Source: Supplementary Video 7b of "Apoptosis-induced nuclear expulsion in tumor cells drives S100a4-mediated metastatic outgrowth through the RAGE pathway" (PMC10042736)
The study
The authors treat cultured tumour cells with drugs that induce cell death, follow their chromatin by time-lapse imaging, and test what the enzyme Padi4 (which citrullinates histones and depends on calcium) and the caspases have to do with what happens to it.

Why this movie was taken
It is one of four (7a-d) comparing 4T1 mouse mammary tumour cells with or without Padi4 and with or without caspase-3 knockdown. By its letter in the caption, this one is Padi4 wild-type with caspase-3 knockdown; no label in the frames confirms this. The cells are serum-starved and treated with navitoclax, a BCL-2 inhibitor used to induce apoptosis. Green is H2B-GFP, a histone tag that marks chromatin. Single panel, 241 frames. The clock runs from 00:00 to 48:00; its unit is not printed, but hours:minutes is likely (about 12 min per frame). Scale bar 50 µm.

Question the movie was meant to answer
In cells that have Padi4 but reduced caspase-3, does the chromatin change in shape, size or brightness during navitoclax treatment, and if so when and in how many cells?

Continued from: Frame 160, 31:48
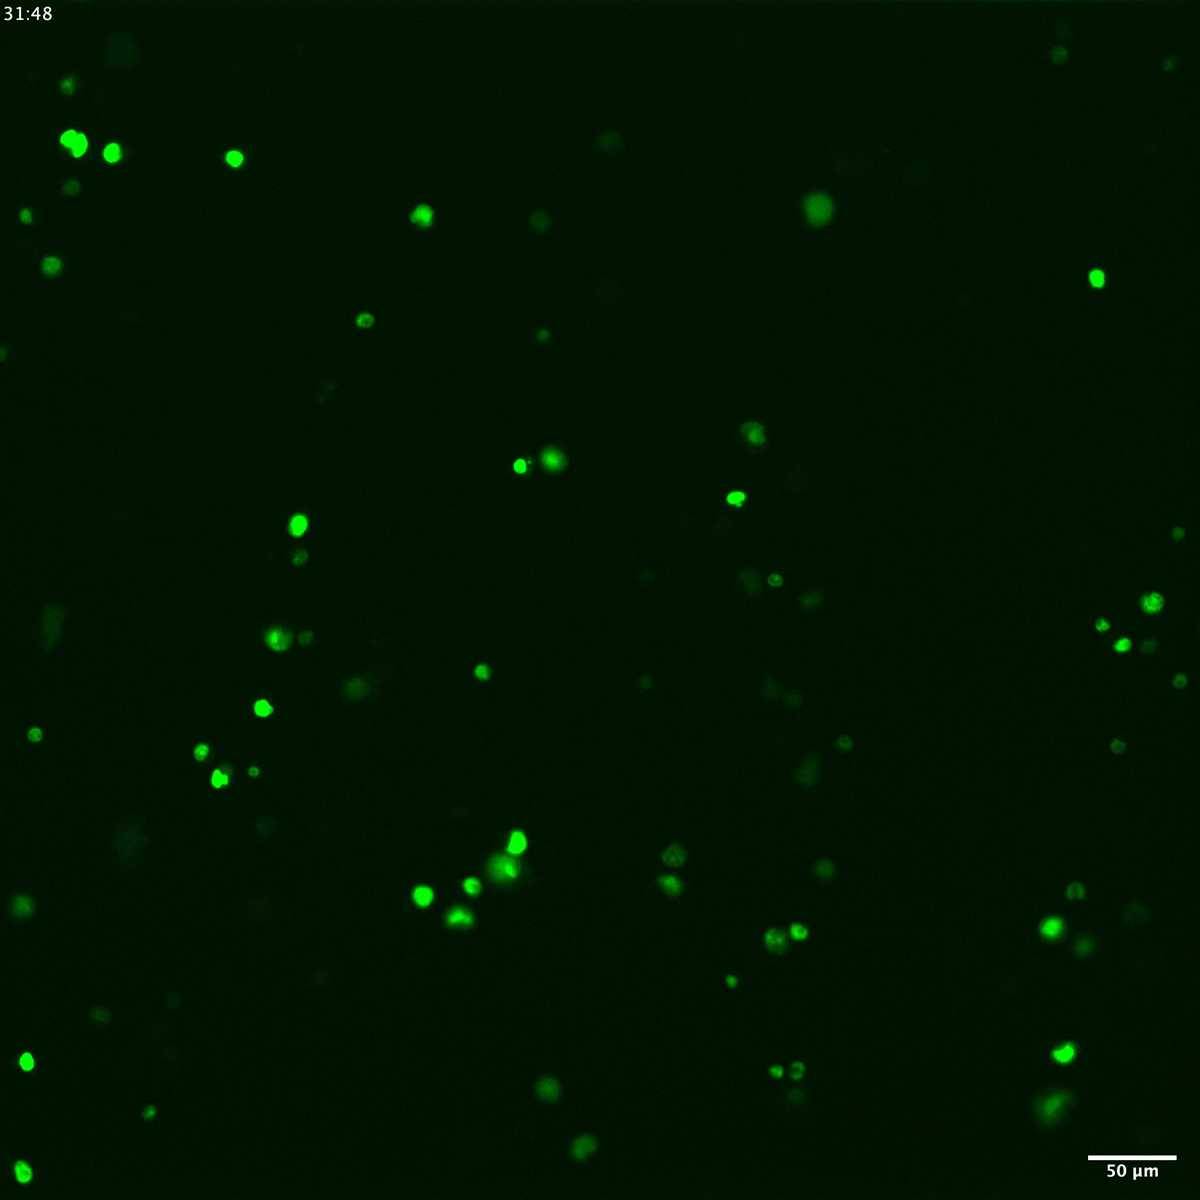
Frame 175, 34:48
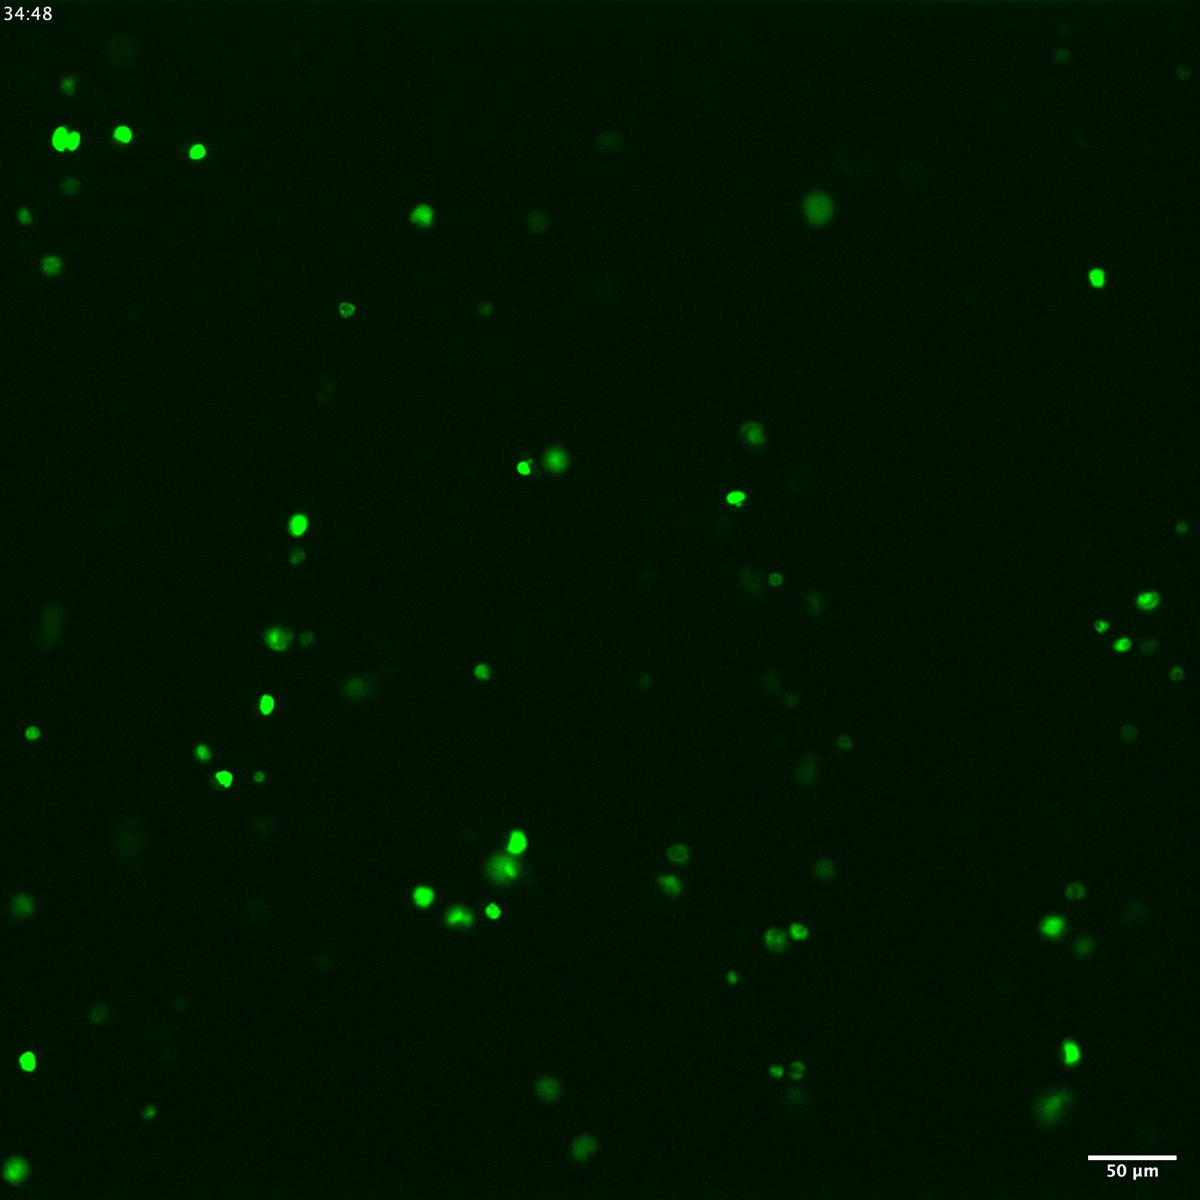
Chromatin condensation and cell state are still holding in most of these cells, and a minority, about a quarter, remain contractile nearly 35 hours in. One more nucleus probably loosens its chromatin: toward the right edge, a small, dim nucleus that is still moving and crisp at 34:12 becomes a fainter, even disc by 34:36, about half as wide again, and then stops. Its signal also falls, so histone loss or defocus may contribute.

The upper-left traveller shifts little until 32:48, then moves nearly 30 µm in 24 minutes, pauses and turns back downward, its chromatin compact throughout. A dim nucleus above centre covers about 30 µm in the first 36 minutes, then almost stops. Such bursts beside stationary neighbours fit amoeboid movement by living cells.

The clefted upper-left nucleus shows two lobes that change from side by side to stacked and back again. That fits two touching cells or a turning bilobed nucleus, not progressive fragmentation.

Just above centre, the hazy nucleus now stays hazy for three hours, but its earlier reversals keep loosening uncertain. At the bottom-left corner, a crisp, notched nucleus becomes rounder and softer, about 15 µm across; its cell also moved, so decondensation is only one possibility. Older candidates persist without obvious enlargement, so Padi4's contribution remains unresolved.

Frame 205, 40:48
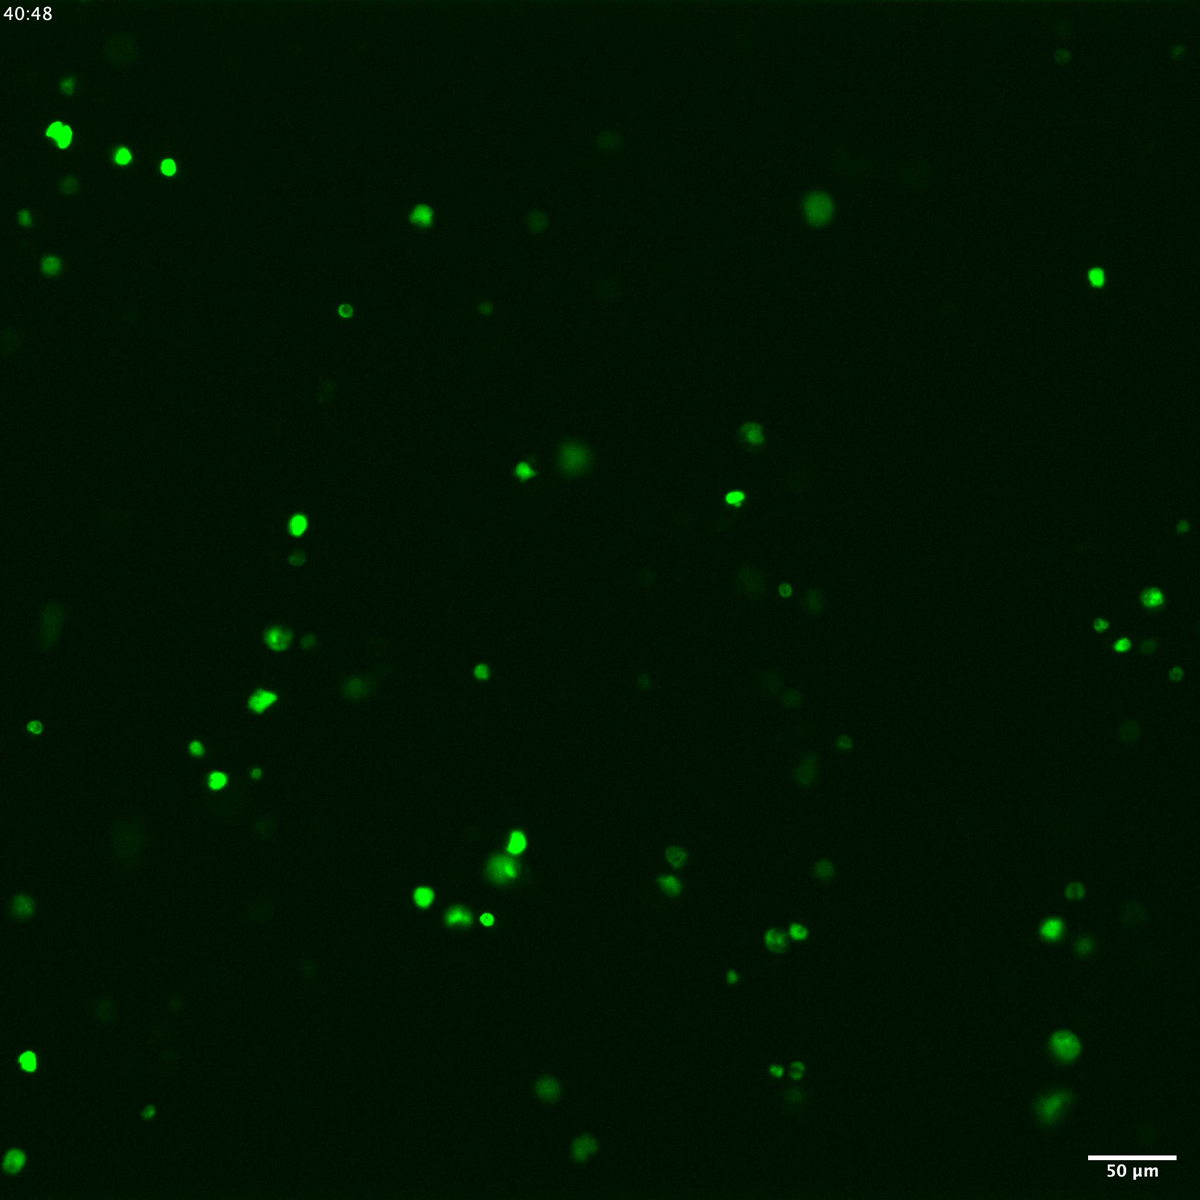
Several cells loosen their chromatin late, and one does so within a single 12-minute step. The upper nucleus of the lower-right pair stays compact and bright until 37:48. At 38:00 it is a dimmer, rounder, mottled body about 19 µm across, compared with 12 µm, and it stays there. Its peak falls by nearly half while the total rises slightly, and its movement stops, so the chromatin has spread as the cell became inert. Padi4 could be citrullinating histones after calcium entry, or the nucleus could be swelling passively.

Left of centre, a bright nucleus that had been small and reshaping spreads into an irregular wedge by 38:24, from about 11 to 15 µm, and also stays fixed. Just above centre, the hazy nucleus becomes much dimmer and broader around 37:00-37:48 and stops moving, so lasting loosening is now likelier there, though lifting off focus still fits. The bottom-left nucleus is crisp and ring-like again until 40:00; its cell then moves, and from 40:36 the nucleus is wider and more even, too recently to call lasting.

Most other chromatin holds its state. In the upper left, two cells draw close at 37:48 and then separate, showing that a little motility persists.

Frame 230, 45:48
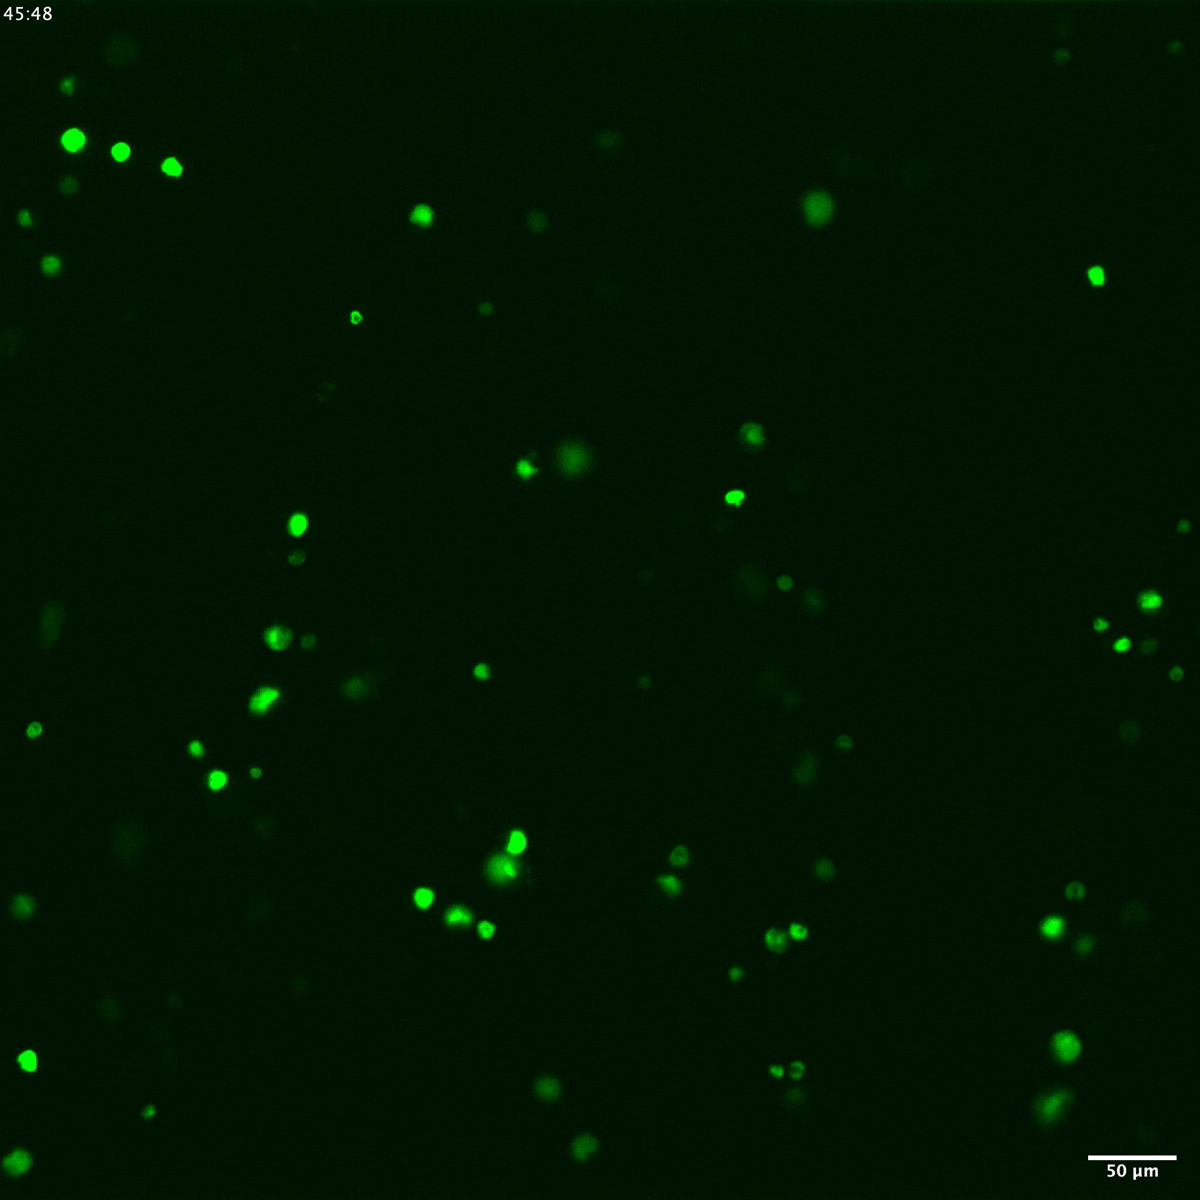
Nearly all of these cells now hold both position and chromatin state, with fewer than one in ten still active, but one nucleus probably condenses late. The small ring-shaped nucleus in the upper left quadrant drifts several micrometres while staying about 8-9 µm across until 44:12. By 45:00 it has shrunk to roughly 7 µm with a brighter rim, and it is still small at 45:48. Its total signal stays nearly the same as its peak rises, so the same chromatin is packed more densely. Compaction in a dying cell would fit, perhaps through residual caspase-3, caspase-7 or shrinkage of the whole cell, but a turn or squeeze could look similar over so short a time.

The bottom-left nucleus goes the other way. It has stayed in place since 40:36 and widened steadily from about 14 to 17 µm, which now favours lasting loosening. The wedge-shaped nucleus left of centre also spreads further, from about 15 to 17 µm, and the upper nucleus of the lower-right pair stays near 18-19 µm for five more hours.

The large clefted nucleus in the top-left cluster rounds up by about 44:12 as it shifts some 9 µm, so its lobes are again not lasting fragments. No wave of expansion follows, and Padi4's part remains unresolved.

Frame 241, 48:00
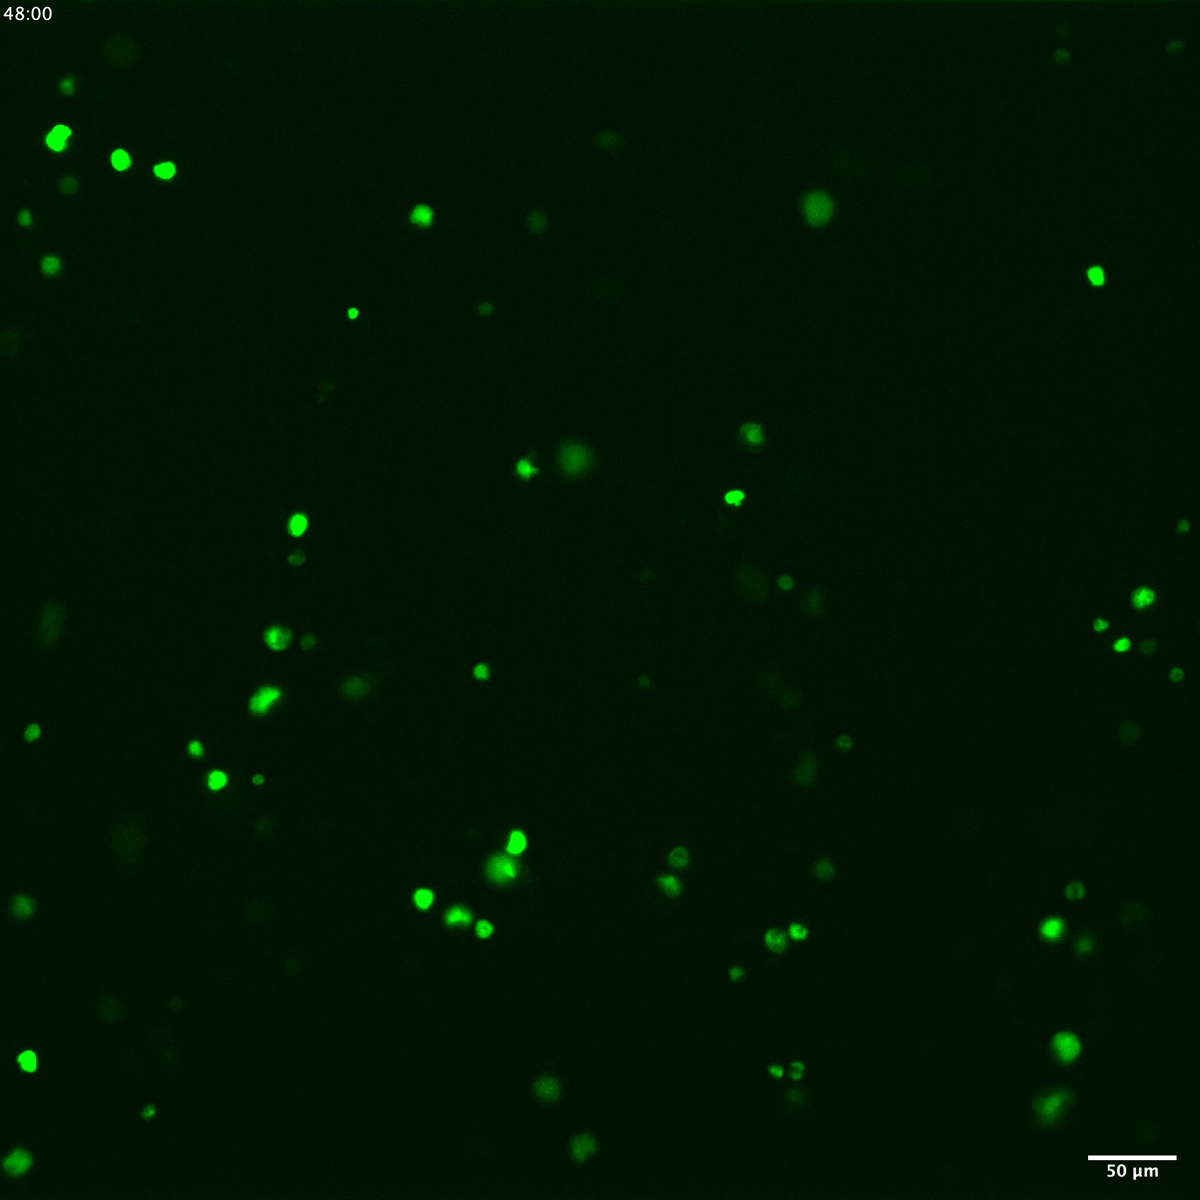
The small ring-shaped nucleus in the upper left quadrant is probably still compacting as the movie ends. Its ring stays recognisable until about 46:48, then closes into a solid bright body by 47:12 and is still solid at 48:00, about 6 µm across. Its peak more than doubles from 44:12 while its total signal hardly changes, which strengthens late condensation, whether through residual caspase-3, caspase-7 or cell shrinkage. The cell also shifts roughly 10 µm and comes back, however, so it may still be contracting or only loosely attached, and a ring turning edge-on could add to the change.

The large top-left nucleus, rounded since about 44:12, becomes clefted again from 47:12 as its cell moves, which fits reversible lobing.

The rest are nearly static. The softened nuclei neither recover nor spread much further, and they now number about 20-25 among roughly 80: the left-edge oval, the patchy ones right and left of centre, the isolated one toward the upper right, the two at the bottom, both of the lower-right pair, the wedge left of centre and the bottom-left one among them. Over 48 hours, lasting loosening is thus plausible in about a quarter of the cells, at scattered times, while most chromatin stays compact. Whether Padi4 or reduced caspase-3 sets that rate requires the companion conditions.

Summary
Navitoclax frees BAX and BAK to open mitochondria and trigger caspases. With caspase-3 reduced, chromatin fate may depend on residual caspases, osmotic swelling and calcium-dependent Padi4. None of these is seen directly; H2B-GFP shows only chromatin extent and density.

The image printed 00:00 is a copy of the 48:00 frame, so the series really starts at 00:12.

At the start, most nuclei are compact, notched or lobed, and about 60% move or change outline. That share falls to about 40% by 12-20 hours, a quarter by 24-36 hours, and almost none by the end. Two nuclei fragment (by 01:24 and about 03:00) and then abruptly disperse into faint bodies about 20 µm across (by 03:24 and 06:24). Others soften without fragmenting, from 00:24 to 40:36. One small ring-shaped nucleus condenses after 44:12.

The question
Answered for this field: yes, in a minority and asynchronously. About 20-25 of roughly 80 nuclei become lastingly wider and usually dimmer, typically from 9-13 to 14-19 µm. Roughly six change before 08:00, seven between 08:00 and 17:00, five between 20:00 and 28:00, and six later. Most others stay compact or shrink, and fragmentation is rare. Defocus may explain a few of the faint ones.

In single fields of the companion movies, identified by caption letter, nuclei wider than 14 µm at half-maximum near the end make up about 34% with Padi4 and caspase-3 both present, 11% here, 14% without Padi4, and 1% with neither. Widespread fragmentation within hours is obvious by eye in both movies with normal caspase-3. Reduced caspase-3 therefore goes with less swelling and less fragmentation, while some softening remains. Display scaling differs and there are no replicates, so these are comparisons, not rates.

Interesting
1. Chromatin softens as the cell stops moving. In nearly all of 17 nuclei measured, movement falls sharply at the step, often from 1 µm or more per 12 min to about 0.2 µm, and in several bright ones the total signal is kept. That argues against simple lifting off focus and suggests that chromatin spreads at death, perhaps when calcium enters. In neutrophils, raised calcium activates PAD4 and calpain and decondenses nuclei (PMC6817590). Moderately sure. Test with a membrane-permeability dye, a calcium sensor and z-stacks, with and without a Padi4 inhibitor.

2. Ring, horseshoe and lobed nuclei about 10 µm across, in fast amoeboid cells, recall neutrophils. Only tagged cells should shine, so another cell type is unlikely; starved, replated tumour cells (as in PMC12317086) may simply round up and squeeze their nuclei. The meaning is uncertain. Test with actin and membrane labels.

3. Death takes several routes: fragmentation then dispersal, softening, late condensation, or arrest with compact chromatin. Cells lacking caspase-3 still die and process caspase-7 but skip some nuclear steps (PMC2713420), so cells here may differ in the caspase-3 they retain. Speculative. Test with a caspase-3/7 reporter, then stain the same cells for citrullinated histone and caspase-3.

